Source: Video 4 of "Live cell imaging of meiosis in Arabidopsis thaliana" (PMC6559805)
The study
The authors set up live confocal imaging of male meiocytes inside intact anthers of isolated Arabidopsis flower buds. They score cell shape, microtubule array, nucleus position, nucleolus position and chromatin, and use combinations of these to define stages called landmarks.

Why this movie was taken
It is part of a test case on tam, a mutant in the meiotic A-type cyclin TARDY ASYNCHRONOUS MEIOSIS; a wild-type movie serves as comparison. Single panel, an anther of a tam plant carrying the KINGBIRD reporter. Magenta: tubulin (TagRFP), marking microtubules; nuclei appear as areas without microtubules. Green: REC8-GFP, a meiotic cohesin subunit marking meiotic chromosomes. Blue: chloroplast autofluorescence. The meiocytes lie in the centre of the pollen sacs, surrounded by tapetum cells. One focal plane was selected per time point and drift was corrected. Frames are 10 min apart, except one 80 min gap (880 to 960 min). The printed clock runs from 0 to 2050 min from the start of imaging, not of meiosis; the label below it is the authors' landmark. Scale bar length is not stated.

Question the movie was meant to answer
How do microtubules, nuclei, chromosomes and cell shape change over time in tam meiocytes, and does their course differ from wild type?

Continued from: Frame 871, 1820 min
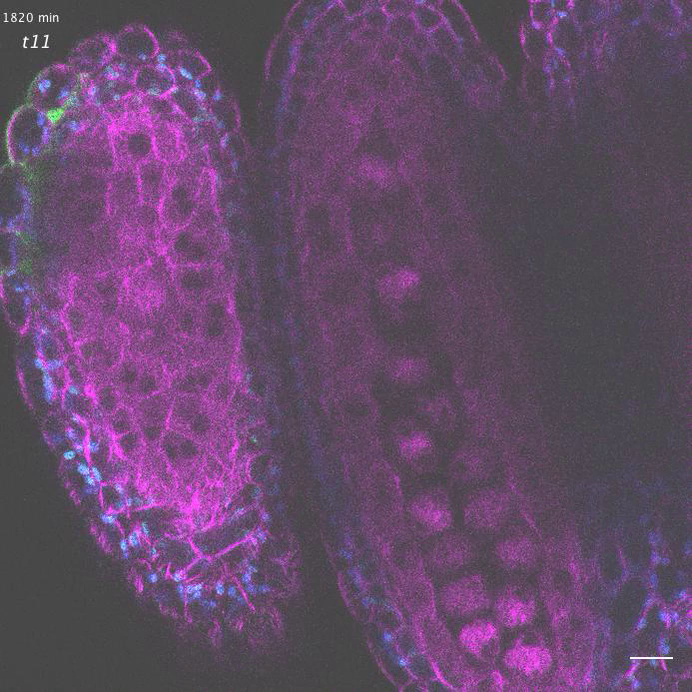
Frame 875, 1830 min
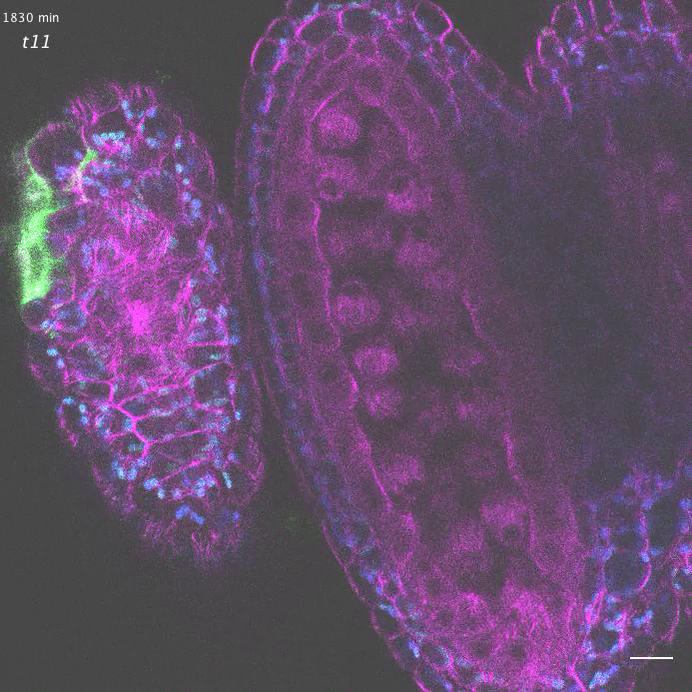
The tam meiocytes are probably passing from anaphase into telophase I. The section is close to that of 1810 min, and in the same cells from tip to mid-sac the compact bodies seen then have become broad, rounded and diffuse, with few compact spindles left, as expected when spindle microtubules spread into a phragmoplast-like array between separated chromosome sets. With the change seen at the base at 1820 min, broadening now extends along the whole sac.

Small, dark, round areas edged by tubulin lie against several of these bodies, near the tip and toward the base. Two are clearer versions of the clearings seen at 1810 min, in cells that held whole spindles at 1790 min. They are therefore probably daughter nuclei starting to re-form, not prophase nuclei of lagging cells, although none is clearly paired across a single cell and the label stays at t11. No division wall is evident, and REC8-GFP is unreadable.

Dark spaces surround many meiocytes inside the sharply outlined tapetal edge, which may reflect callose around them or tubulin-poor cytoplasm. The neighbouring organ's fibrous microtubules reflect a more superficial cut.

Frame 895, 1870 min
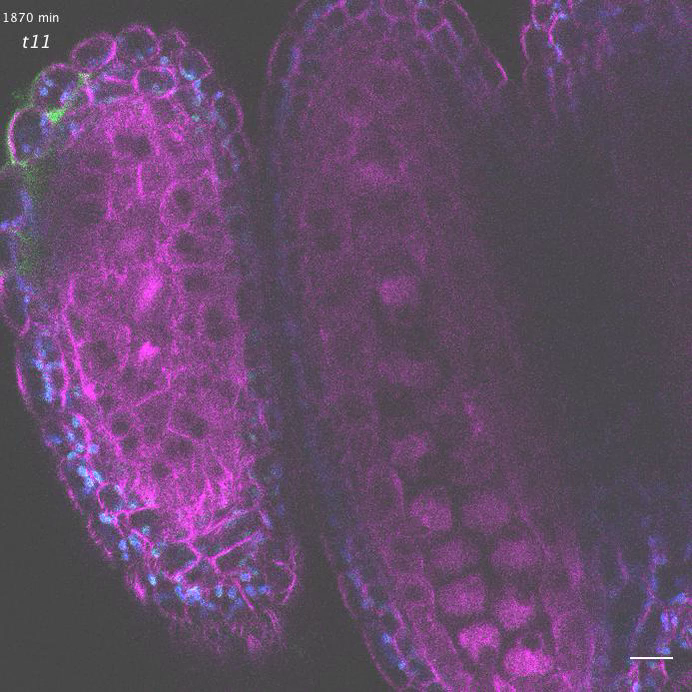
The tam meiocytes are probably in telophase I, and some are re-forming nuclei. From 1830 to 1860 min the section stays nearly constant, and broad, diffuse tubulin bodies persist at the same positions. A meiocyte near the tip and one near the base each keep a small, round, tubulin-edged clearing against the mass throughout; it shows best from 1840 min, as expected for a nucleus rebuilding at one end of a phragmoplast-like array. The sister nucleus of neither is visible.

At 1870 min the section returns to that of 1820 min and shows the same basal meiocytes, about eight of them. Each still contains a broad tubulin mass separated from its neighbours by dark gaps, little changed over 50 min, and two of the lowest have a dark notch or round area at the edge. Callose or tubulin-poor cytoplasm could form the gaps. No cell shows a clear nuclear pair or division wall, and REC8-GFP is unreadable. This stage is thus much slower than the 20–30 min entry into M phase.

In the neighbouring organ, two compact tubulin bodies among interphase-like inner cells are probably mitotic spindles, so division there is sparse, not absent as the 1820 min section suggested.

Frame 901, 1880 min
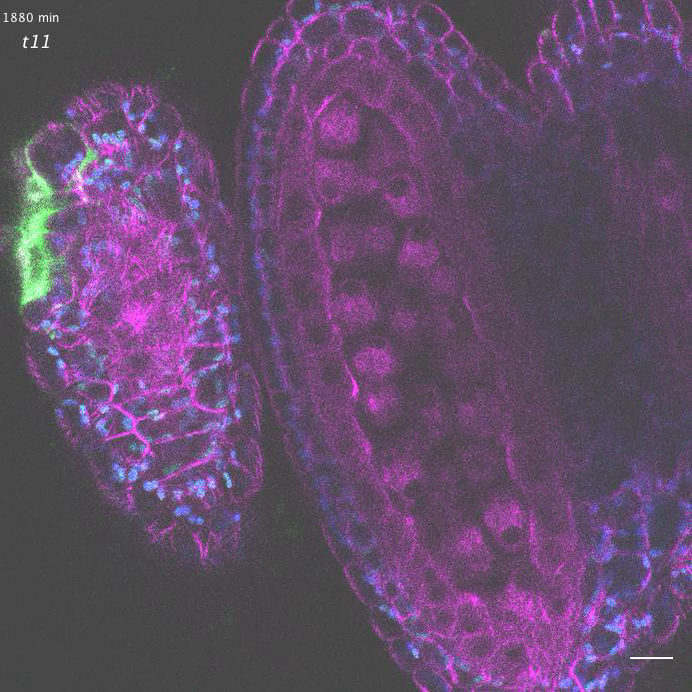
The tam meiocytes remain in telophase I, with the same re-forming nuclei and no visible advance. The section returns to that of 1830–1860 min, and the meiocytes near the tip and near the base keep their small, round, tubulin-free areas, sharply edged by tubulin, against broad masses; a second cell near the tip has a fainter one. These clearings have been present since about 1830 min, and the two clear ones lie in cells that held spindles at 1790 min. They are thus best read as nuclei re-forming at one end of a phragmoplast-like array, rather than prophase nuclei of lagging cells. The sister nuclei probably lie out of plane. Other cells show only rounded, diffuse masses, one mid-sac mass having a brighter rim around a paler centre, consistent with the unchanged t11 label.

Wide dark spaces isolate many meiocytes from each other and from the tapetum, probably callose or tubulin-poor cytoplasm. No division wall is evident, and REC8-GFP is unreadable. The change of section accounts for the neighbouring organ's more superficial appearance.

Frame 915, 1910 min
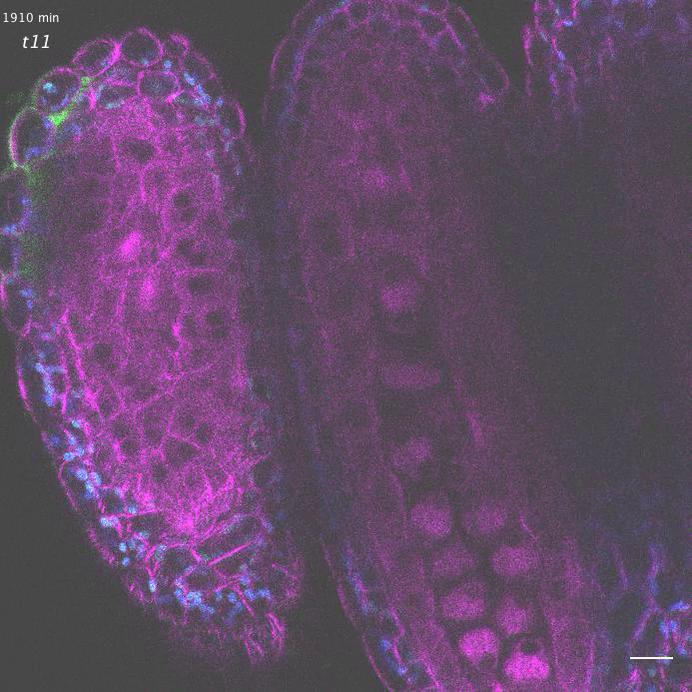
The tam meiocytes remain in telophase I, and the nuclei they are re-forming are persistent structures. From 1880 to 1900 min the section barely moves, and the meiocytes near the tip and near the base keep their small, round, tubulin-edged clearings without obvious growth. No partner nucleus appears beside either, probably because it lies out of plane.

At 1910 min the section is again that of 1820 and 1870 min, with the same eight or so basal meiocytes. Each is filled by a broad, rounded tubulin mass isolated by dark gaps, and one of the lowest has a small, dark, round area against its edge, again a candidate nucleus. The broad arrays have therefore lasted about 90 min in these cells with no visible partition into dyads. In the wild-type movie the comparable arrays last about 60 min before second-division spindles form, so tam cells are probably slow, or not preparing for another division. The label stays at t11; REC8-GFP is unreadable.

The neighbouring organ's inner cells are mostly in interphase, with two compact, probably mitotic bodies. One lies where a body was seen at 1870 min; a second one from then is gone, and a patch that was faint has brightened.

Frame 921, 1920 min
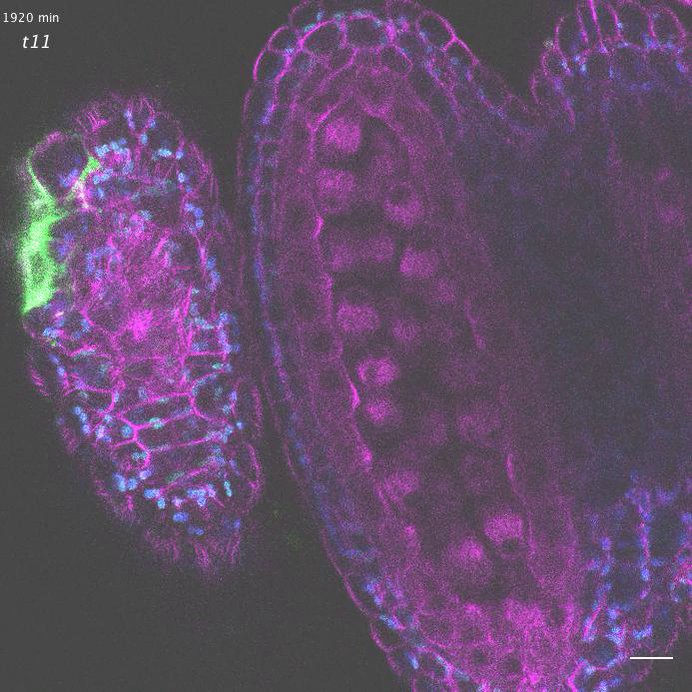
The tam meiocytes remain in telophase I, with nuclear re-formation progressing slowly if at all. The section again opens the sac from tip to base, in the plane last seen at 1900 min, and broad, rounded tubulin masses still fill most meiocytes. The cells near the tip and near the base each carry the same small, round, tubulin-edged clearing against the mass, now about 90 min old and little changed. A mid-sac cell again shows a brighter tubulin rim curving around a small, paler centre, first seen about 40 min earlier and possibly another nucleus forming. None has a visible partner.

Two tubulin lobes lie side by side in the upper sac with a fainter zone between; they could be halves of one dividing meiocyte or two neighbours. No division wall is evident, the label stays at t11, and REC8-GFP is unreadable.

The neighbouring organ's change reflects a more superficial cut, so its mitotic bodies cannot be followed.

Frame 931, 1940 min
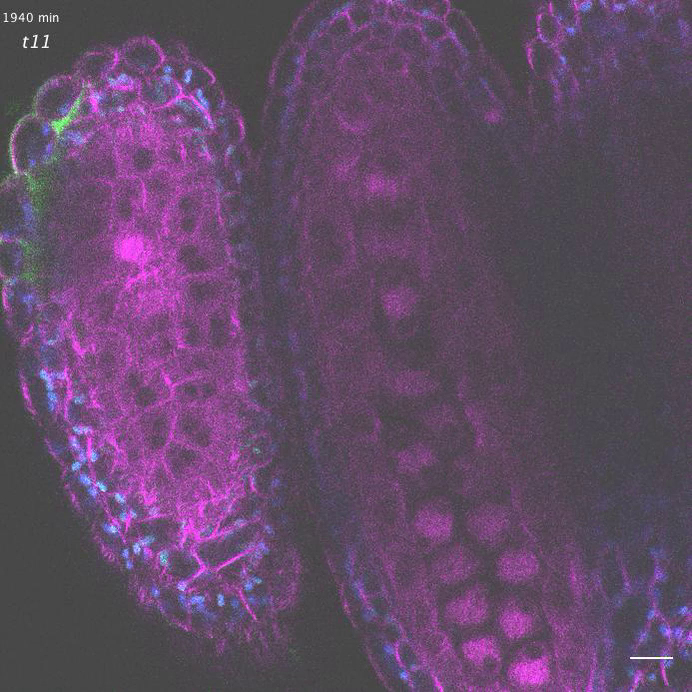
The tam meiocytes remain in telophase I, holding their broad tubulin arrays without visibly partitioning into dyads. Through 1930 min the section barely moves, and the meiocytes near the tip and near the base keep their round, tubulin-edged clearings against the tubulin mass. These have now been recognisable for about 100 min without obvious growth or a visible partner, as expected for nuclei re-forming slowly at one end of the array.

At 1940 min the section of 1910 min returns, with the same eight basal meiocytes, each filled by a rounded, fairly even tubulin mass and isolated by dark gaps. One of the lowest carries a small dark area at its edge. These cells have kept such arrays since 1820 min, about 120 min, roughly twice as long as in the wild-type movie, where second-division spindles then form. The label stays at t11; REC8-GFP is unreadable.

In the neighbouring organ, one inner cell has a compact, probably mitotic tubulin body among interphase-like cells. A second patch below it is now diffuse, through mitotic exit or a change in depth.

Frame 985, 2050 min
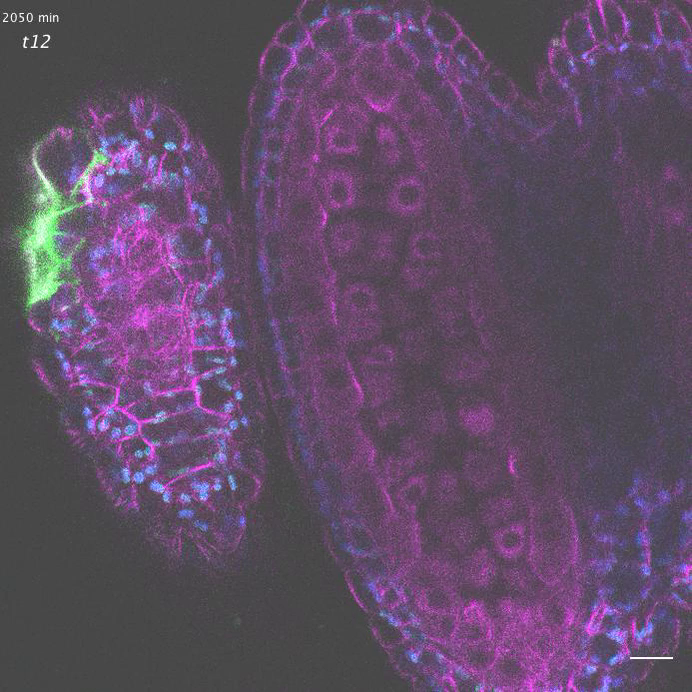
The tam meiocytes leave the first division and rebuild interphase-like nuclei. Their broad tubulin masses persist through about 2000 min. From 2010 to 2040 min, some basal cells develop rings around dark centres while neighbours remain filled, and the label becomes t11/t12. By 2050 min, rings encircle round nuclei from tip to base, where the same section at 1960 min showed masses. The two cells with long-lasting clearings, near the tip and the base, are now fully ringed, which confirms those clearings as re-forming nuclei. Microtubules probably leave the phragmoplast-like zone for the re-formed envelopes, as expected in late telophase I or interkinesis; the move to t12 fits.

One bright mid-sac mass suggests a lagging exit. Most cells show one ring, so a sister nucleus may be out of plane. No dyad wall or second spindle appears within 280 min of the first spindles filling the sac. In the wild-type movie second-division spindles follow the first in about 110 min, so meiosis II is strongly delayed or skipped; null tam alleles mostly skip it (PMC2887465). REC8-GFP remains unreadable.

In the neighbouring organ, two dense spindles persist from 1970 to 2030 min, so the patch diffuse at 1940 min had not exited mitosis.

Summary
Male meiocytes replicate DNA once, pair their chromosomes in prophase I, then divide twice. CDK–cyclin activity drives these transitions and microtubules are reorganised at each one. Here, tubulin fills the tam meiocytes evenly at 0–160 min, then gathers on one side of the nucleus by 410 min. One-sided arrays persist beyond 960 min, while granular nuclear signal, probably REC8, marks the meiotic chromosomes. Compact, probably mitotic bodies appear through the tapetum at 560–660 min. From 1210 to 1270 min, tubulin increasingly encircles meiocyte nuclei. Late prophase then becomes mixed: from 1280 to about 1740 min some cells hold dense tubulin masses beside apparently intact nuclei. Between 1750 and 1770 min, spindles replace rings along the sac, base slightly before tip. Broad, phragmoplast-like arrays form by 1820–1830 min and persist to about 2000 min, some with a small nucleus re-forming at one end. Rings around re-formed nuclei spread from 2010 to 2050 min. Neither a dyad wall nor a second spindle is visible before the movie ends.

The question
The movie, set beside the wild-type one, answers much of it. The microtubule course of tam is clear: even (0 min), one-sided (410–1210), ringed (1250–1740), spindle (1770–1810), broad array (1820–2000), ring again (2050). Nuclei lose their visible outline by 1770; some regain it from 1830 and most by 2050. The order of the first division is as in wild type, and so are the abrupt entry and roughly 40 min of spindles. Three things differ. tam cells stay ringed for about 500 min, against some 200–300 min in wild type. Some build dense masses that wild-type cells lack. Wild type goes from first to second spindles in about 110 min, with broad arrays for about 60 min; tam keeps broad arrays for about 180 min and shows no second spindle in 280 min. Each genotype is one anther here, so durations are indicative. Cell shape is less clear; dark gaps isolate meiocytes by 1830–1870, but rounding and callose are not resolved. Chromosome condensation, segregation and cohesin removal cannot be read. Meiosis II is delayed or skipped; the movie ends too soon to say which.

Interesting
1. Dense tubulin masses form beside intact-looking nuclei; the basal one lasts from 1280 to about 1740 min, and a large spindle stands at its place at 1760 min. A companion tam movie shows masses merging into spindles. Unbalanced CDK control might let cytoplasmic microtubules reorganise before nuclear envelope breakdown. I am confident the masses exist and are a tam defect, but not of their cause. Tracking them in z-stacks with envelope and EB1 or MAP65 markers, in tam, complemented and wild-type anthers, would test this.

2. Mixed late-prophase cells give way to nearly synchronous spindles at 1750–1770 min. Wild type does the same, so whatever aligns entry seems to survive loss of TAM. A shared trigger, perhaps passed through cytoplasmic channels, could do it. The burst is secure; coupling is speculative. Faster volumetric imaging, dye-movement assays and altered callose deposition could test it.

3. Telophase I is prolonged: nuclei visible from about 1830 min stay small beside a broad array until they are ringed by 2050 min. Low CDK activity after anaphase might hold cells there instead of driving a second spindle. The persistence is secure in two tracked cells; the cause is a guess. Longer imaging with a chromatin marker, in several tam alleles, would show whether these cells become dyads or divide late.

